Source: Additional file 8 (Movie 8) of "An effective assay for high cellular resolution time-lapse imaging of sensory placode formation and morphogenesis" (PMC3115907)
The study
The authors electroporate reporter constructs into the head surface ectoderm of chick embryos in ovo, cut transverse slices of the head through the trigeminal ophthalmic region, embed them in collagen and film them on a widefield fluorescence microscope. Trigeminal placodes in this ectoderm give rise to sensory neurons of the cranial ganglion.

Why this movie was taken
To view cell shape in a normal, unperturbed slice, probably stage 14-15. Single grey panel: membrane GFP only, outlining electroporated ectoderm cells and their descendants; the nuclear H2B-RFP channel is omitted. Opening labels: ecto, ectoderm; mes, mesenchyme; g, ganglionic anlage. White lines mark the basal surface of the ectoderm; the arrow is not explained in the caption. The caption says "same as Movie 6", but the text and frame count suggest the two-channel partner is Movie 7: projected 45 µm z-stack, 20x objective, one frame every 3 min, about 336 min. No scale bar or clock is visible in the supplied frames.

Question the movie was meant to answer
How do the labelled cells behave over time, in position, shape and relation to one another?

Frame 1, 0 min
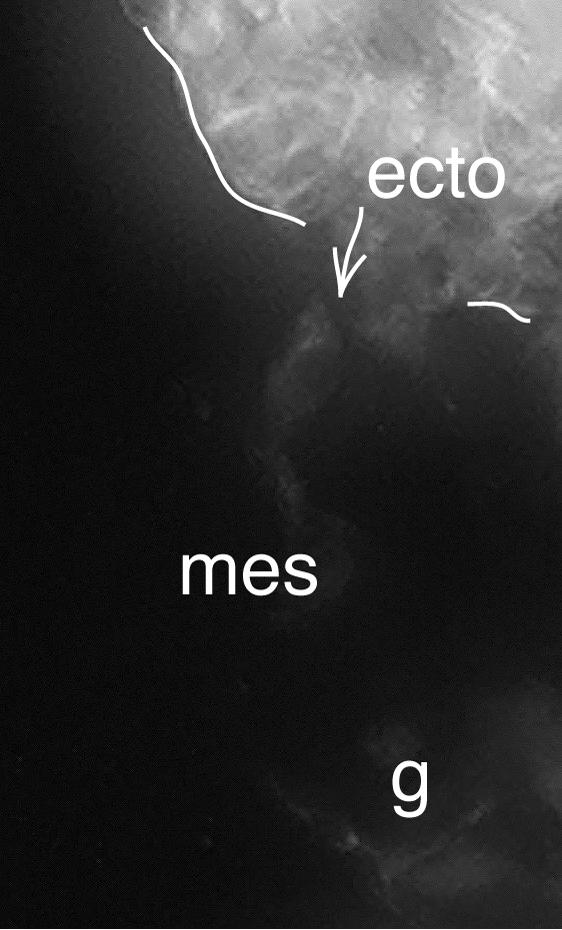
The trigeminal ophthalmic placode is a patch of head ectoderm that supplies sensory neurons to the cranial ganglion. In chick, placodal cells are known to commit to a neuronal fate in or near the epithelium, leave through gaps in its basal lamina, and migrate inward among neural crest-derived mesenchyme to join the condensing ganglion, where crest cells also contribute. Because only ectoderm was electroporated, membrane GFP marks these cells and their descendants, while the mesenchyme is present but unlabelled and therefore dark. The movie asks how labelled cells change shape, position and contacts along this route.

At the start, the route already appears populated. The ectoderm is densely labelled, with elongated and rounded outlines overlapping in the projected stack. Its marked basal border is interrupted at the arrow, where fainter labelled cells extend out of the epithelium, probably at an exit site; the basal lamina itself is not stained. Below, a thin, discontinuous chain of cells reaches into the mesenchyme, and labelled cells with slender processes lie in the ganglionic anlage, so some descendants presumably arrived before filming. The chain suggests that cells follow one another in contact, but a single frame cannot show movement or its direction.

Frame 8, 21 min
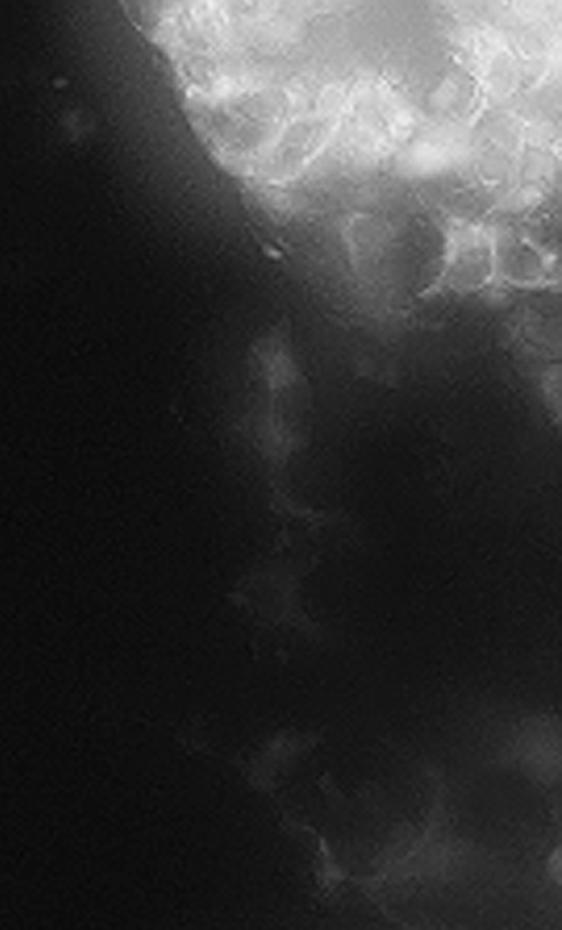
Labelled cells in the mesenchyme are actively remodelling, but they make little clear headway toward the ganglion in these 21 minutes. The chain stays near the exit site. Its uppermost broad outline becomes two compact bodies joined by a thin strand by 15 min, yet the nuclear marker in the companion movie of this slice shows only one nucleus there, so it is probably one stretched cell, and no division is seen. Below, a slender process comes to bend sideways, while the next cell changes from rounded to angular with short protrusions. Actin-driven extension and contraction probably underlie these changes.

Beside the chain, a wedge-shaped cell pushes out of the gap at 9–18 min and is a faint rounded outline by 21. Its dim nucleus already lies just beneath the ectoderm, so it is probably leaving.

The clearest traveller lies at the ganglionic anlage: it alternately compacts and elongates while moving about a cell diameter or more sideways, so migration here is not simply inward. It shows no detectable nucleus, so it may lack the nuclear marker, or be a process tip or cell fragment. Deeper branched processes persist.

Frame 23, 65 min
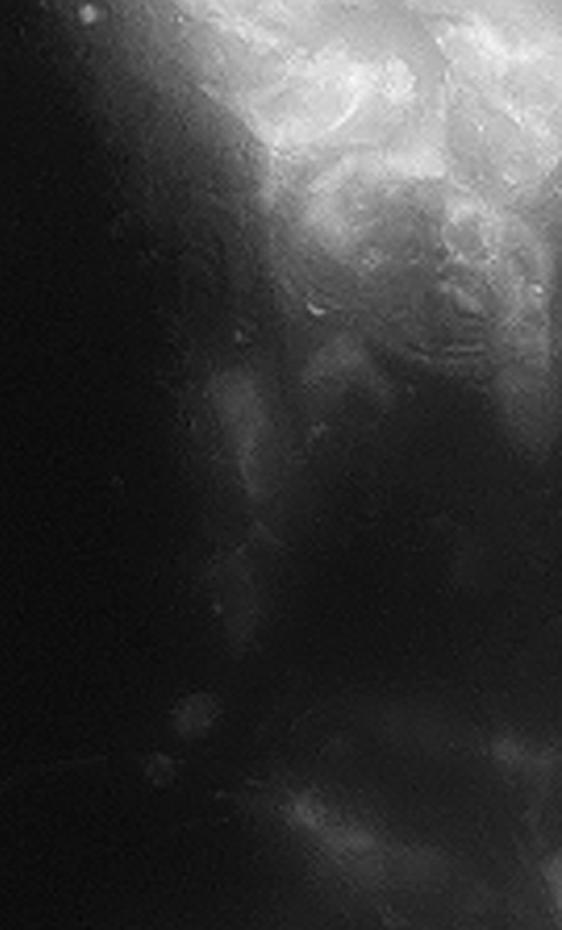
The ganglionic traveller now shows how it probably moves: it sends a long, thin process sideways by 27–36 min, and its body then shifts the same way by about a cell diameter, with little inward progress. Protrusion followed by actomyosin-driven pulling would fit. It rounds at 42 min, looks two-lobed at 51, elongated at 59, and is two small bodies at 65. Neither body shows a detectable nucleus, although neighbouring cells do, so division is not supported; fragmentation or beading of a process, or a cell lacking the nuclear marker, could look like this.

The chain keeps its place while its members reshape. The top cell, still with a single nucleus, rounds and then stretches toward the ganglion by 65 min. The cell below branches sideways before narrowing, so contacts appear flexible.

At the exit side, the faint rounded outline just beneath the ectoderm becomes an arched, two-legged form. The companion movie shows two dim nuclei there by 51–62 min where one was clear before, so a second cell has probably come through beside the first. The epithelium also bulges inward around them.

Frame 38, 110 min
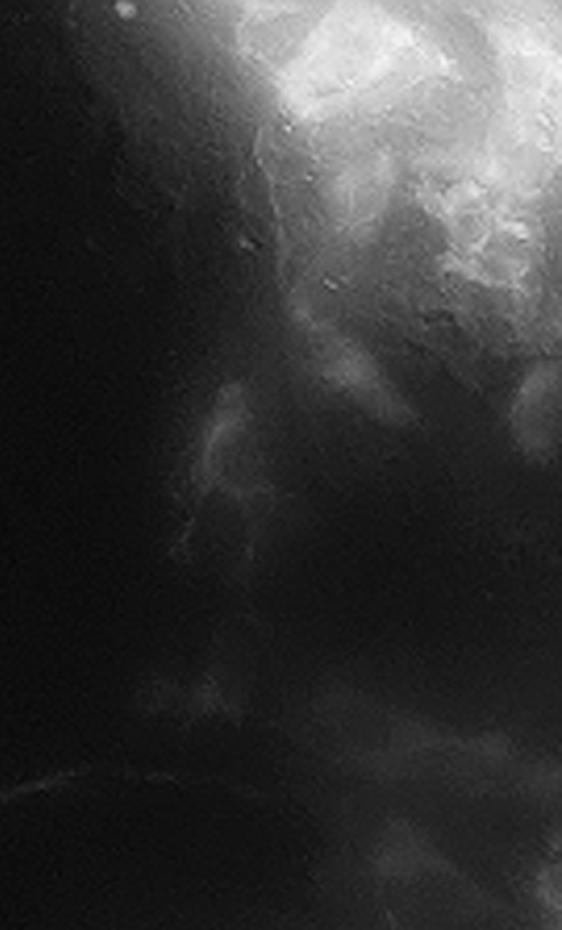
The arched form just beneath the ectoderm has polarised, as expected of neuroblasts preparing to migrate. It broadens at 71–80 min, narrows by 89–95, and by 101 is a spindle angled into the mesenchyme. Its leading end advances, but the nuclear marker stays near the rear, where two dim nuclei seen earlier now overlap, so two closely apposed cells may share this outline. By 110 min its rear meets a fine strand along the ectodermal edge, perhaps a trailing process, though that could be the border itself. Another nucleus waits about one nuclear diameter behind, probably the next cell to leave.

In the chain, the top cell compacts by 80 min, then extends a side process and finally two processes toward the ganglion, without travelling. The fainter cell below moves inward by roughly one and a half nuclear diameters, opening a gap, and reaches the ganglionic traveller by 101–110. So chain members move independently.

The traveller's bodies become a beaded row with no detectable nucleus of their own. Deeper, one cell points a process toward the chain at 71–89 min and then loses it, while a long, fine process runs sideways beneath the traveller from 95 to 110 min, leading back toward the ganglion.

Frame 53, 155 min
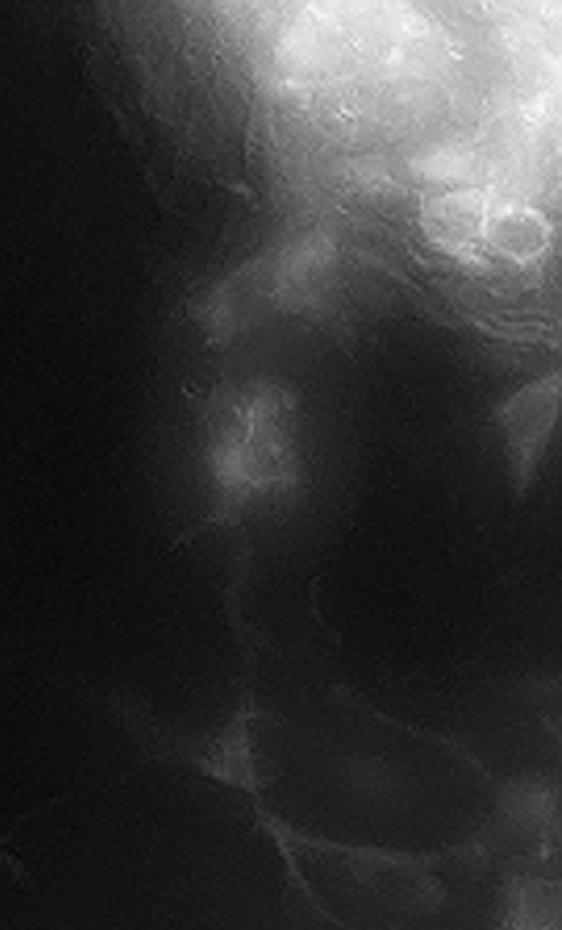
The cells that had left the ectoderm now join the chain, and others follow through the same exit. The first outline abandons its earlier heading: it compacts by 119 min, reaches toward the top chain cell by 125, lies alongside it by 131, and by 149 they form a compact cluster. The companion nuclear movie separates two dim nuclei in this outline from 116 min and three nuclei in the cluster by 152, so a pair of emigrants joined one chain cell. Contact or local guidance cues could steer the turn.

Behind them, a brighter nucleus moves out at the basal edge by 140 min with a dimmer one beside it, and by 155 their shared arched outline extends toward the cluster. Nearby, a rounded mesenchymal cell becomes an inward-pointing wedge, and two ectodermal cells round up.

At the ganglion's edge, the lower chain cell merges in outline with the traveller by about 125 min, then moves away sideways. Meanwhile a ganglionic cell slides its body outward along the long sideways process, its nucleus advancing three to four nuclear diameters between 125 and 149 min. By 151–155 it meets a thin process reaching down from the cluster, so contact is made from both sides.

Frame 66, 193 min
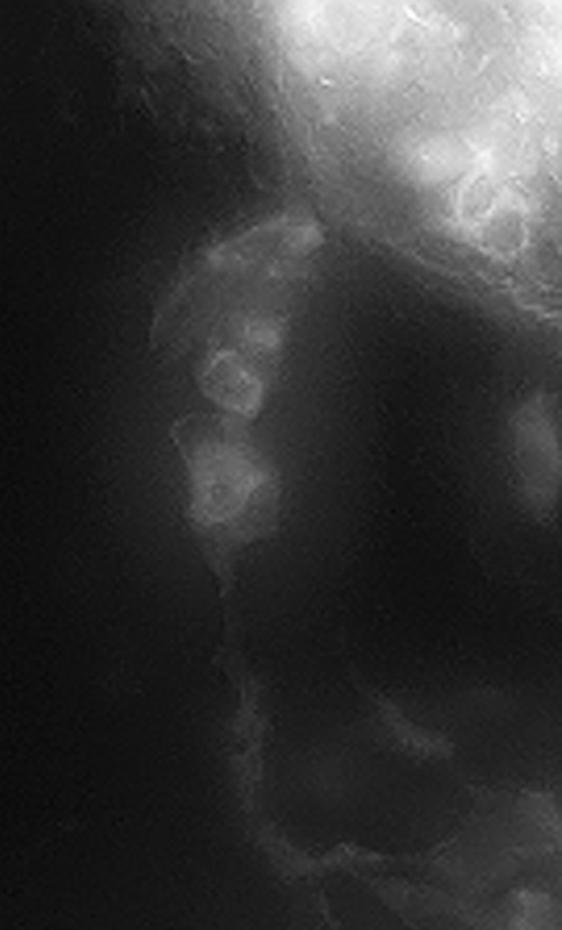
The exit site is now feeding a stream of cells. The second arch touches the cluster through a fine strand by 167 min, then its leading body follows: by 181 a rounded cell lies just above the cluster, its nucleus having moved inward by about two nuclear diameters since 155. This reach-then-translocate sequence fits protrusion followed by actomyosin pulling. The dimmer nucleus beside it stays nearer the exit, so two cells shared that arch and then separated.

A broad, faint outline becomes visible behind them by 181, with faint nuclei of its own. The third tracked emigrant's nucleus crosses the border at about 181–190 min, and by 193 it lies in an arched cell just outside, whose bright rear tip is probably a trailing end pulling free. A very bright nucleus with little membrane signal stands at the border directly behind, so membrane label alone undercounts the leavers.

The cluster, holding three nuclei, advances less than a cell diameter. The cell from the ganglion flattens, its sideways process fades, and by 193 an almost continuous strand runs from cluster to ganglion. A nearby fine process thickens into a spindle, through body movement or focus. The two rounded ectodermal cells change shape but stay in the epithelium.

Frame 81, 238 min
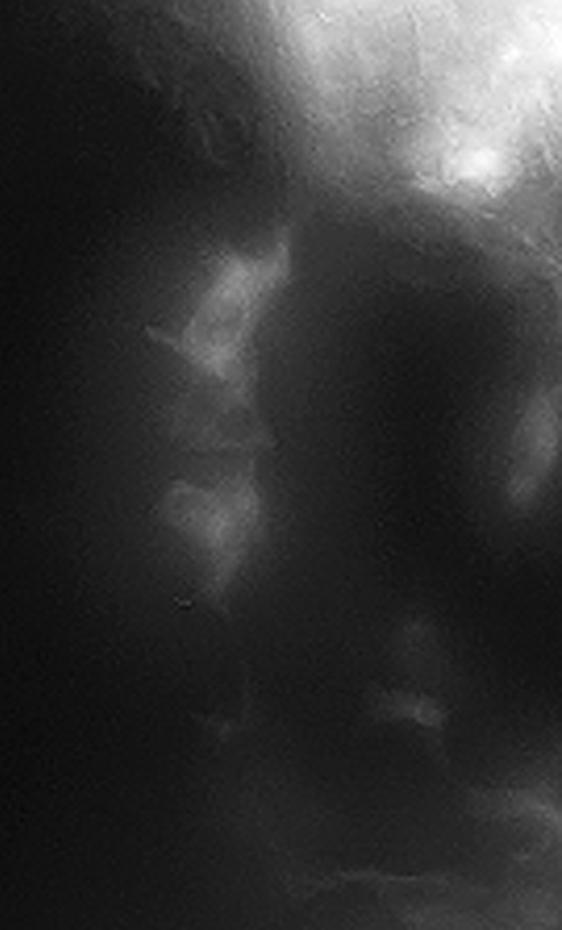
Two more emigrants join the column, and they travel further than its older members. The third emigrant's arched form compacts by 202 min and by 229–238 is a spindle aimed at the cells ahead; its nucleus moves inward by about one and a half nuclear diameters. The very bright nucleus behind it clears the border by 199–205 min and slides past alongside, covering about four nuclear diameters by 238. The side processes at 208–223 and 238 min arise beside this nucleus, so they may belong to that weakly outlined cell. A dim nucleus sits in the spindle's tapered rear, so another cell probably still lies nearest the exit.

The rounded second cell sends a process to the cluster's flank by 208 min. The broad oval that then opens between them encloses a cluster nucleus, so cells are rearranging around each other. The cluster narrows into an inward-pointing wedge and its members advance about a nuclear diameter or less.

The strand to the ganglion becomes beaded, then faint and broken by 238, through retraction or focus loss. The two rounded ectodermal outlines merge into a bright patch: from 199 min one nucleus of the pair breaks into irregular clumps without two tidy daughters, which suggests cell death rather than exit.

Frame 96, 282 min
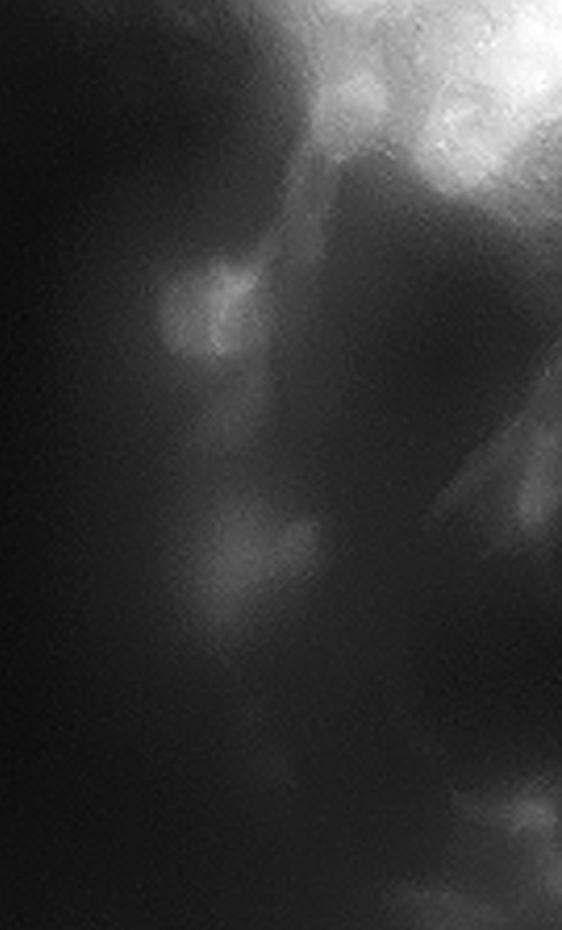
The exit site now recruits a probable new emigrant, which reaches into the mesenchyme before its body leaves. A faint process extends from the ectoderm at 253 min, meets the third emigrant by 262–268, and by 282 is a broad, blunt column. The nuclear marker supports this order: a nucleus arrives at the base of the process only at 268–277 min and is still there at 282. Leading-process extension before body translocation would suit squeezing through a narrow gap.

The third emigrant stalls: its tapered rear shortens, it compacts by 253–262, extends backward to touch the newcomer by 268–274, then rounds up. Contacts therefore also form toward followers. The leading cluster loses its inward point and grows a side lobe, with little advance.

In the neighbouring mesenchyme, a process angles inward by 282. The companion movie of the adjacent ectoderm shows that this is another fresh emigrant: its nuclear signal crosses a second gap in the border at about 259–262 min and slips past a resident mesenchymal cell by 280. A rounded outline reappears in the ectoderm's bright patch, bulging basally but still inside. Deeper strands and the small ganglionic spindle fade, probably partly through focus.

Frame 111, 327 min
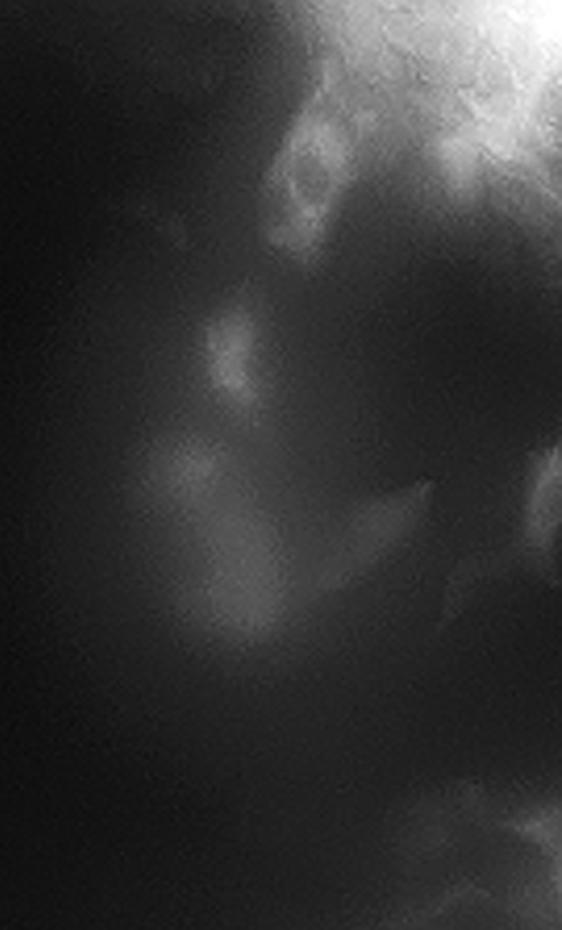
The exit now carries two cells at once, while the newcomer from the neighbouring ectoderm makes one of the movie's fastest translocations. The leading process narrows and shortens by 297 min, and the nucleus at its base advances only slightly as the outline fills at 303–312. A second nucleus then comes up behind and moves inward by more than a nuclear diameter, so by 321–327 the elongated outline holds two nuclei, one ahead of the other, mostly outside the epithelium with a rear tapering into it. The dark oval is the follower's nucleus, which excludes membrane GFP. Cells thus squeeze out in tandem, process first and body second, probably with actomyosin contraction behind the nucleus.

The neighbouring newcomer extends a long process toward the cluster by 297–303 min. Its bright nuclear signal, with a dimmer one close behind, moves about five nuclear diameters that way over this interval, so it may even be two cells together. By 327 its broad front meets or overlaps the cluster while its rear is pointed. Cells can thus converge from outside the column.

The third emigrant narrows and resumes a small inward shift, separating from the exiting cells, so that contact was temporary. The cluster loses its side lobe and lengthens back toward the faint cell behind it, with little advance.

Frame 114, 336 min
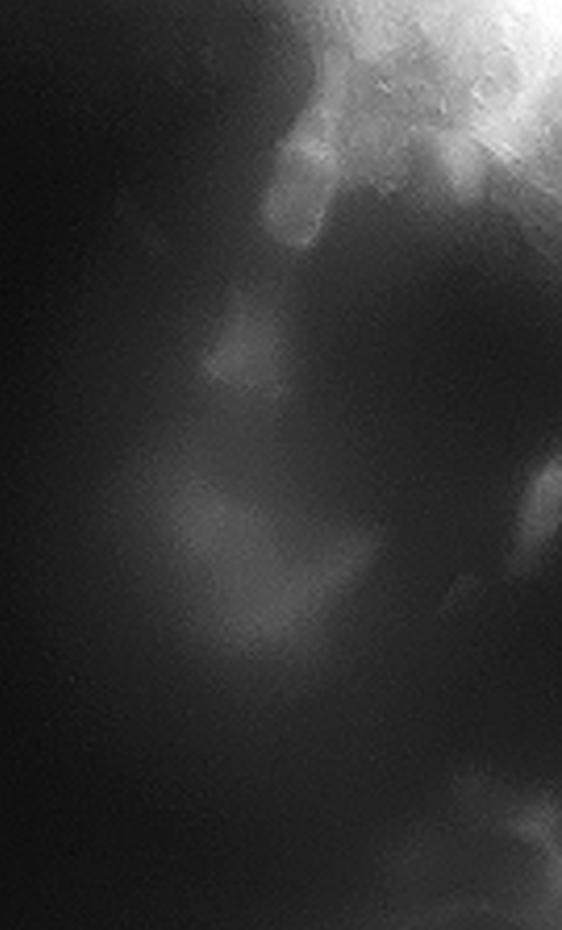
The exiting pair ends the movie still tethered: its front stops advancing while the outline rounds up outside the epithelium. Its ragged leading end becomes smooth and blunt by 330–336 min, and its rear narrows to a stalk still running into the ectoderm. The dark oval loses its clear outline as the two nuclei stack closely along the exit axis, and the bright transverse border behind the front compartment is probably where the two cells meet.

The third emigrant spreads from a narrow body into a triangle with a broad inward front, without travelling. In the neighbouring newcomer, the nucleus shifts forward by one to two nuclear diameters and the pointed rear is drawn in by about half a cell diameter, probably by actomyosin contraction. It now forms a V with the cluster, although blur hides their boundary.

Overall, the movie supports successive emigration, often in pairs, through a shared exit site, with cells reaching, pausing and exchanging contacts as they form a loose column. A second nearby exit contributes at least one cell. No cell that left during filming clearly reaches the ganglion, and no division is seen along this column.

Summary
The trigeminal ophthalmic placode supplies the ganglion with neuronal precursors that leave the head ectoderm and migrate inward through mesenchyme. Membrane GFP, read with the nuclear marker from the companion movies of this slice, shows this as a stream through one shared exit site. At 0 min a thin chain of labelled cells already lay in the mesenchyme, and others in the ganglionic anlage. An outline beneath the ectoderm, holding two nuclei, polarised by 101 min and joined the chain by 149. A second outline, also with two nuclei, arched out by 155; its leading cell reached the cluster by 181. A third emigrant crossed the border at 181–190 min, followed by a weakly outlined cell with a bright nucleus. From 253 min a process reached out again, and by 327 two nuclei filled that outline, still tethered at 336. Emigrants usually reached first and moved their bodies later, probably through actin protrusion and actomyosin contraction. A ganglionic cell slid outward to meet a process from the column at 151–155 min. No cell that left during filming clearly reached the ganglion.

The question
The movie answers it partly. Shape is the clearest result: labelled cells alternate among rounded, spindle and branched forms, most clearly at the exit site (193, 282 and 336 min). Position changes unevenly: column members creep by about a nuclear diameter in 45 min, while a few move several (125–149, 199–238 and 282–327 min), some sideways. The ectodermal border also recedes by about three nuclear diameters over the film, so part of the widening gap is tissue spreading. Contacts form by fine processes and by apposition, then often break: the exiting process touched the third emigrant at 262–268 min and had separated by 306. The nuclear marker shows that single membrane outlines often hide two cells. It shows no division along the column. Arrival at the ganglion and exact cell identity remain unresolved, because the z-projection overlaps cells and focus drifts.

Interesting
1. Emigrants reuse one exit site (155, 193, 282 and 336 min), and a second gap releases at least one cell (259–262). An early leaver may keep a basal lamina gap open, or the site may lie beside a local cluster of neurogenic cells. I am confident of the reuse, but not of its cause. Live laminin labelling, or ablating the first emigrant, would test this.

2. Cells often leave in pairs: two nuclei share the outline at 51–116, 140–155 and 300–336 min. A leader may open the way for a follower, or both may be sisters born in the epithelium. I am fairly confident of the pairing, less of its meaning. Lineage tracing of paired nuclei, and local myosin inhibition in the leader alone, would separate these.

3. Cells turn toward or converge on the column (125–149 and 297–327 min), and the third also reaches back toward its follower (268–274). Contact attraction is possible, but shared cues or unlabelled crest corridors, which are known to define the path of placodal neurons [PMC9953625], could explain it. In chick, N-cadherin knockdown spares delamination but disperses placodal neurons [PMC9475207], so adhesion probably matters after exit. My confidence is low. Labelling crest cells, filming N-cadherin-depleted emigrants, or ablating the cluster and watching whether approaching cells lose direction would test it.

